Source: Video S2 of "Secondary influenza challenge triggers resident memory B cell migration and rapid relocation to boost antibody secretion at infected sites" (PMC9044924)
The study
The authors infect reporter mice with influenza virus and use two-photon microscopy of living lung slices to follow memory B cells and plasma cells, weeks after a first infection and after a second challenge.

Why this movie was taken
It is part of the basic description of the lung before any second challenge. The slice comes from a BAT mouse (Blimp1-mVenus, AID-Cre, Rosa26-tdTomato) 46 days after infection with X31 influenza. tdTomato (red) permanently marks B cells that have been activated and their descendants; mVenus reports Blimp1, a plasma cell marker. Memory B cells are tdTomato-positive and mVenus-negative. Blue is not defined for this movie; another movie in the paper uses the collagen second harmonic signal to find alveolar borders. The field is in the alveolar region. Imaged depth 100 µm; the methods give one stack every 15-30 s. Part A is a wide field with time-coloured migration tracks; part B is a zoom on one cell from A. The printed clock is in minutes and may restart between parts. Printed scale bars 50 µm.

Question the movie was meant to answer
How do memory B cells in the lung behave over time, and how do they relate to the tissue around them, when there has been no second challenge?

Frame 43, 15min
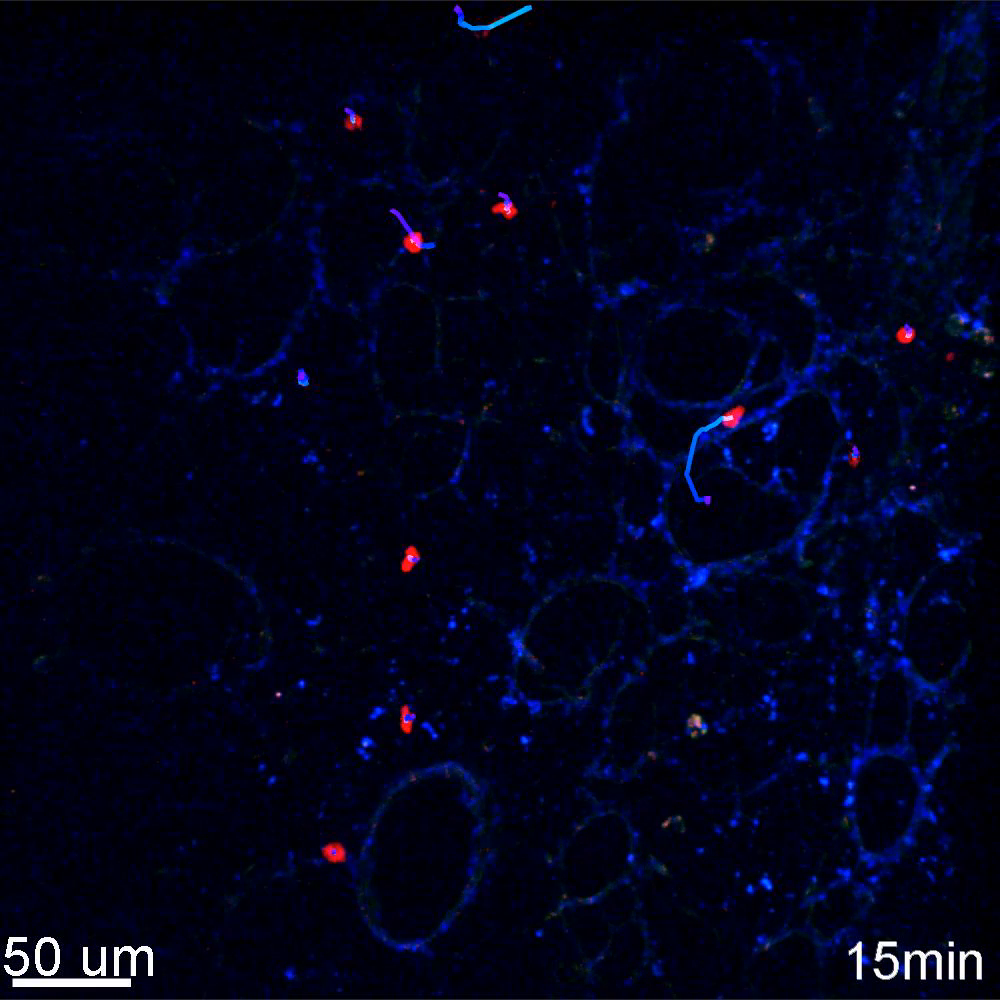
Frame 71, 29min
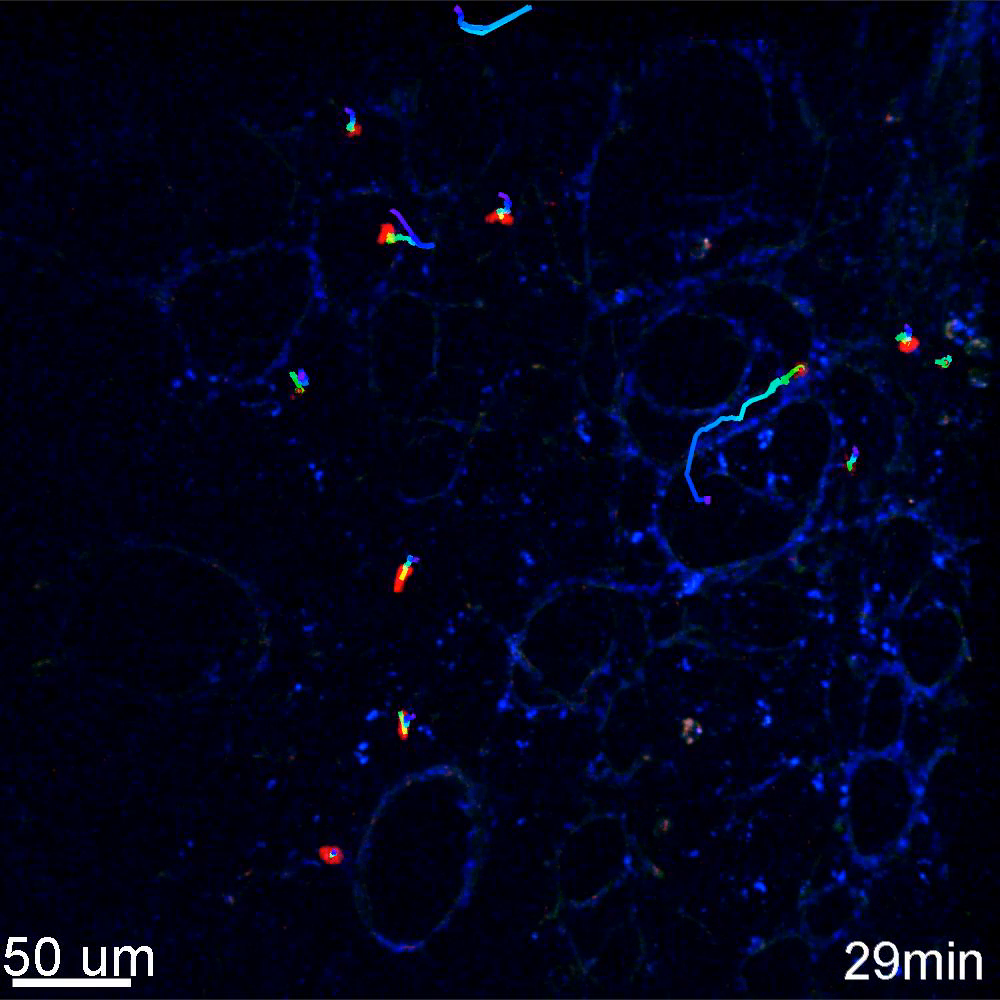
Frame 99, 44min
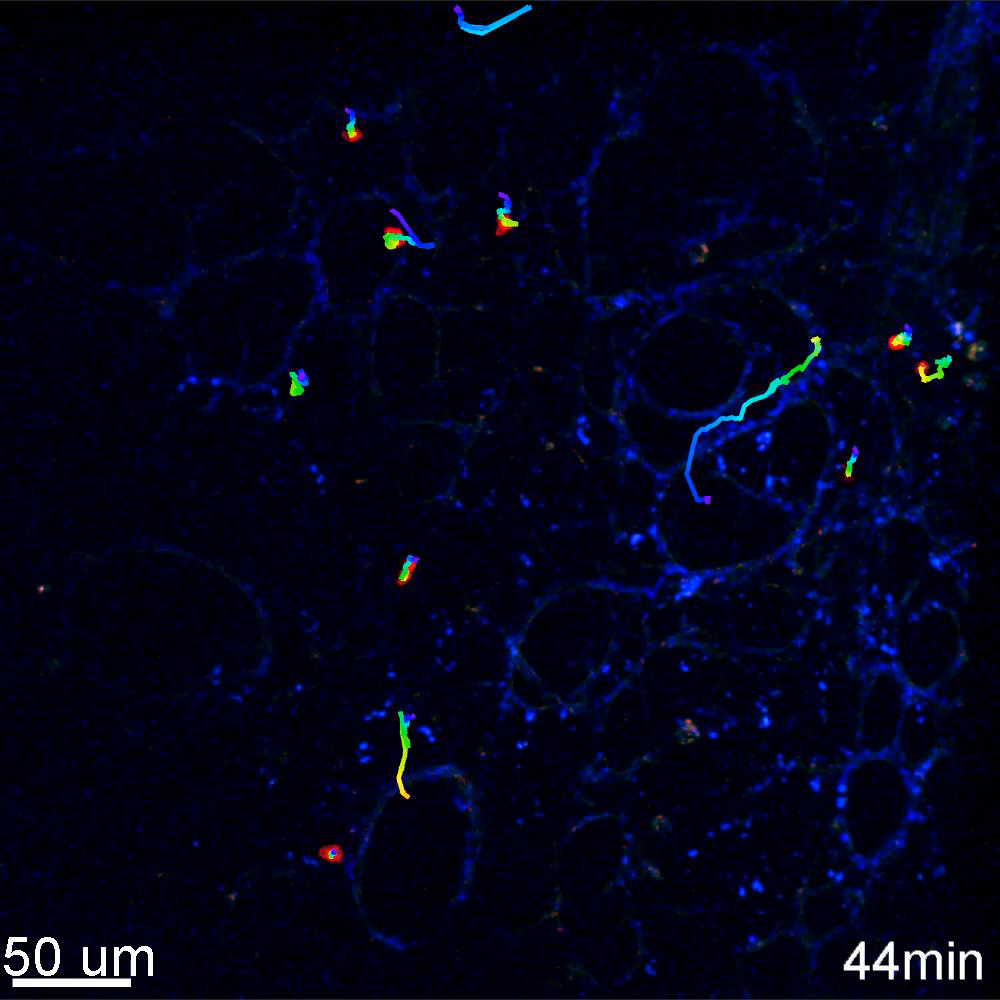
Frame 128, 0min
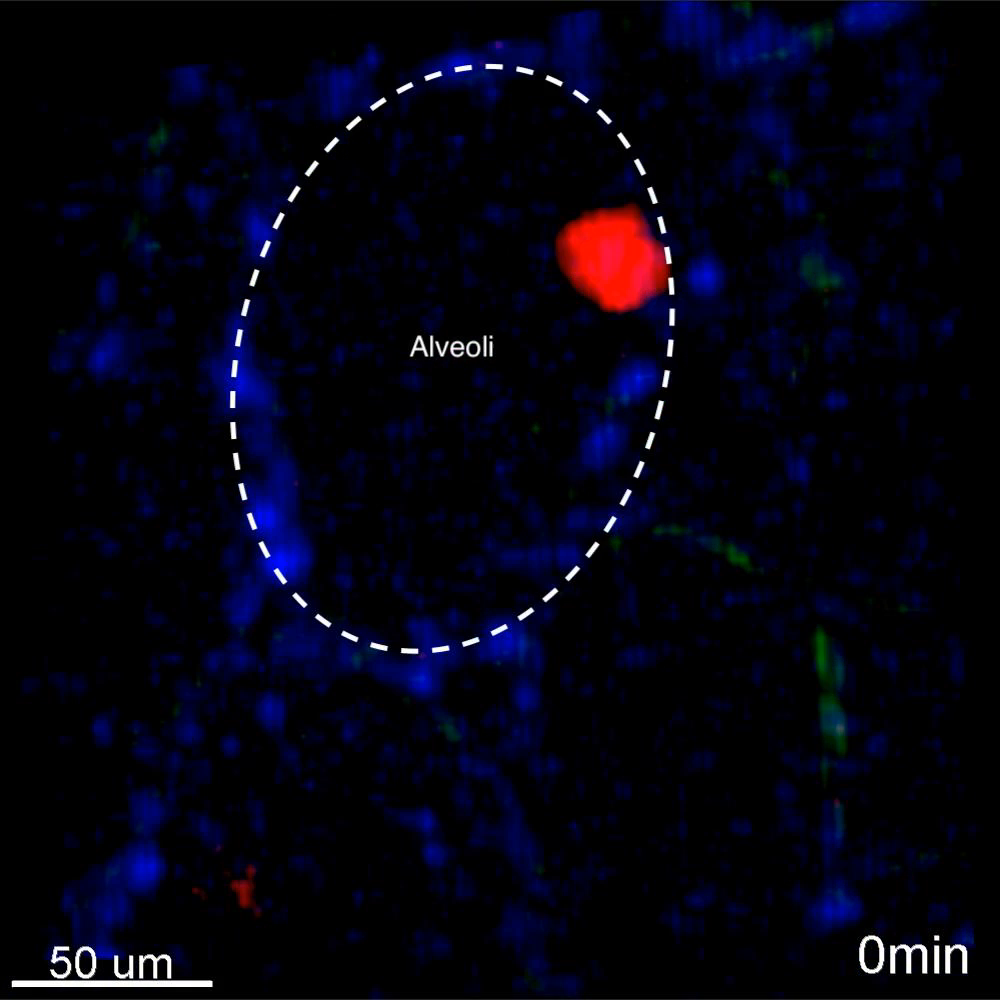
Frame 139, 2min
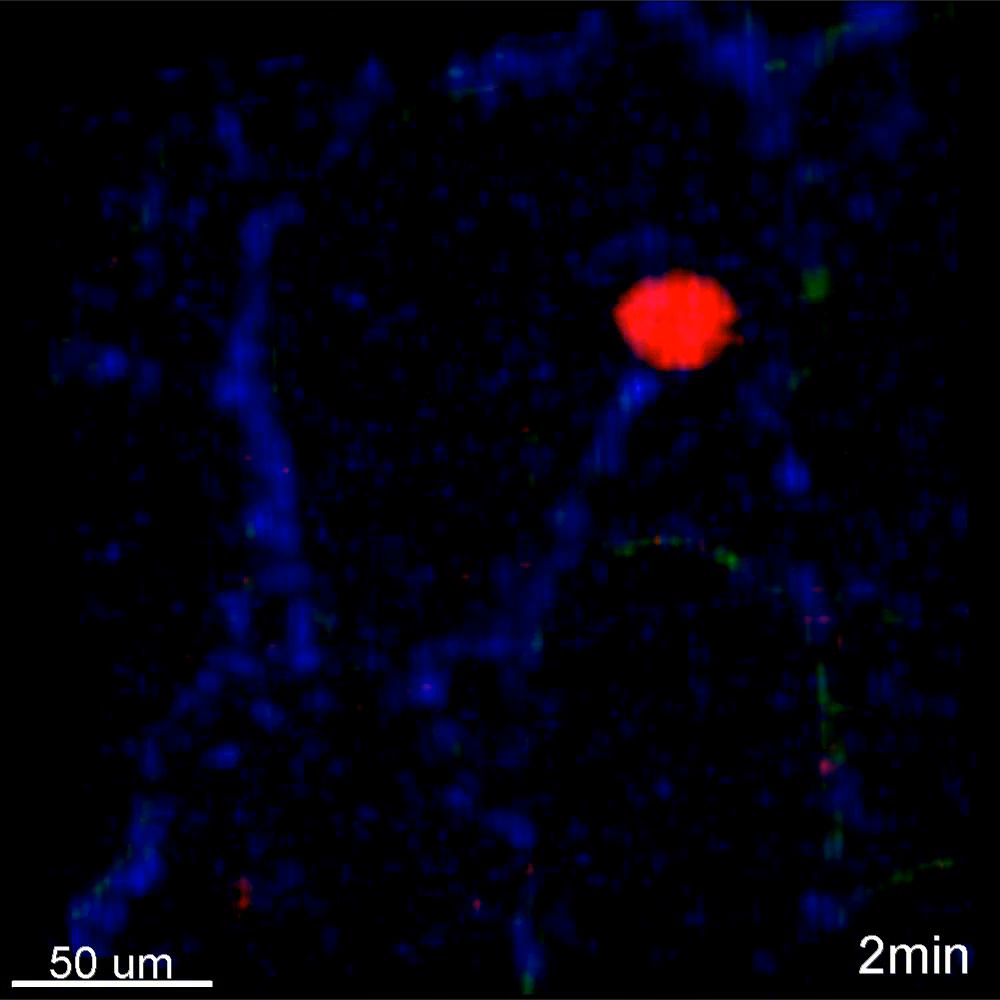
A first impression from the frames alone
A cell that rocks in place turns its rocking axis into a run. Seen: the cell swings back and forth along one line by up to about 10 µm until about 34 min. It then runs 30-35 µm along that line by about 41 min, at roughly 5 µm/min, which is close to the speed of the earlier runner. Inference: waiting and running may be two states of one cell, and the axis of travel may be set before the run starts. A run would then begin when one of two alternating fronts persists. The background mentions neither rocking nor switching. The other runner also waits about 7 min before moving. These are only one or two cells, so a local cue arriving at 34 min remains possible.

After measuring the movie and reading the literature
One resting memory cell rocks, then runs
In a living lung slice, one resting memory B cell out of eight swung back and forth about every five minutes along one line and then moved off along roughly that line, but three other cells that started to run did not rock this way first.

The rocking cell is real, but only one of eight tracked cells does this, and most of the proposed link between rocking and running does not hold.

A lone memory B cell above an oval collagen ring stretches along one near-vertical line and moves back and forth on it. Its outward peaks come at 7.3, 11.0, 16.2, 21.5, 25.7 and 30.9 min, up to 13 µm, and it returns each time to almost the same upper point. The repeat near 5 min exceeds noise with the same short-term memory (p=0.0005; 0.004 for the best of eight cells; the lag window was chosen after seeing the trace), and the other seven show nothing. Drift is at most about 4 µm and unrelated. From about 34.6 min the cell moves about 22 µm outward, stops about 2.5 min at the ring, goes about 10 µm further and disappears from view. Depth change may distort that ending.

The tests that matter came out as follows. Axis: the run lies within 9-12° of the rocking line, but this happens by chance about one time in eight to ten, and sideways movement is so small that a narrow path in the tissue would explain both. Rocking first: one of four run starts. The earlier runner in this movie was nearly still before leaving. Both run starts in Video S3, after rechallenge, lacked such rocking, and their small earlier movements lay 28° and 42° from the run. Beat: the run's first leg peaked 7.9 min after the last swing, against 3.7-5.2 earlier, so it was late. Speed: the run was faster than every outward swing, for example 8.5 against 6.8 µm/min, though return strokes reached 8.0. So the run is not shown to be just another stroke.

Seen: rocking, a pause, then a run roughly on the same line. Untested: what guides the line, whether two fronts alternate, and what starts the run. A local cue at about 34 min remains possible. The Video S4 cell also rocks along one axis, irregularly and without a run.

The source paper reports probing at rest and run starts after rechallenge; in the parts I read I found no rhythm or axis comparison. T cells in inflamed lung are known to move back and forth for tens of minutes and then go straight (PMC5647329). What remains new is a single example in a resting memory B cell, with an interval near 5 min.

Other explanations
1. A preset internal axis or a stroke that fails to reverse (the reader's idea). About 15%. For: axis agreement, runs outward in the direction of the swings. Against: agreement is 10-13% by chance and expected from a narrow path; 3 of 4 run starts lack rocking; run late and faster than outward swings.
2. A local cue or opening at about 34 min. About 25%. The two largest swings towards the ring at 25.7 and 30.9 min and the faster run would fit; no cue is imaged, so untested.
3. Drift or tissue motion. Below 3%: at most about 4 µm, uncorrelated.
4. Movement in depth seen in projection. About 10% for part of the signal, mainly the end: the lower ring fades late and the cell vanishes in one frame. Untestable without the stacks.
5. Track overlay hiding the cell. Below 5%: four of six peaks precede frame 58, where overlay becomes heavy, but of the large ones only 16.2 min does; red ends remain visible later.
6. The rhythm is chance. About 10%: best-of-eight p=0.004, but only six peaks and a window chosen after seeing the trace.
These overlap and need not sum to 100%.

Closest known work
PMC5647329 (opened, passages), nearest: effector CD8 T cells in LPS-inflamed mouse lung move back and forth for tens of minutes and then switch to straight migration; ROCK is needed and vessels guide. Same: lung two-photon explant, same-cell switch. Differs: T cells and acute inflammation; the passages read give no repeat interval and no comparison of rocking and run axes. Left as new: one resting memory B cell doing this, with a roughly 5 min interval.
PMC9044924 (opened): probing at rest, run starts after rechallenge.
PMC7850500 (opened, passages): excitable-actin model with straight and diffusive episodes, run direction random after a diffusive episode.
PMC11044945 (opened, passages): follow-up, static distribution; no oscillation found.
PMC6705860, PMC4886529 and PMC5010735, not opened, abstracts only: runs and turns, rests or tumbles in other cell types.

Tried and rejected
Drift or shared motion: rejected. Rhythm as a general property: 7 of 8 cells negative, S4 not periodic. Rocking as a prelude to runs: 3 of 4 run starts negative; the earlier runner had SD below 0.9 µm per axis for 6.8 min; S3 example 1 stayed within SD 2.8/1.6 µm but deformed and moved left late before running right, so it was not motionless, and example 2 had SD 1.8/0.5 µm, an elongated spread that partly includes its early creep. A third fast track at the top edge of this movie leaves the field and was not scored. Pre-run axis v run in S3: 28° and 42°; not measured for the earlier runner. Run onset on the beat: came out against. Run speed equal to swing speed: came out against for outward strokes; return strokes overlap with the run. Steady growth of swings: sizes alternate. One run speed near 5 µm/min: this run peaks at 7.9-9.3; the earlier runner ranges 0.3-9.8 and nets 3.2 µm/min from 7 to 33 min. First tracking boxes missed two cells and were replaced. Cannot be run here: raw 3D tracking, many cells, actin or myosin, chemokine block.

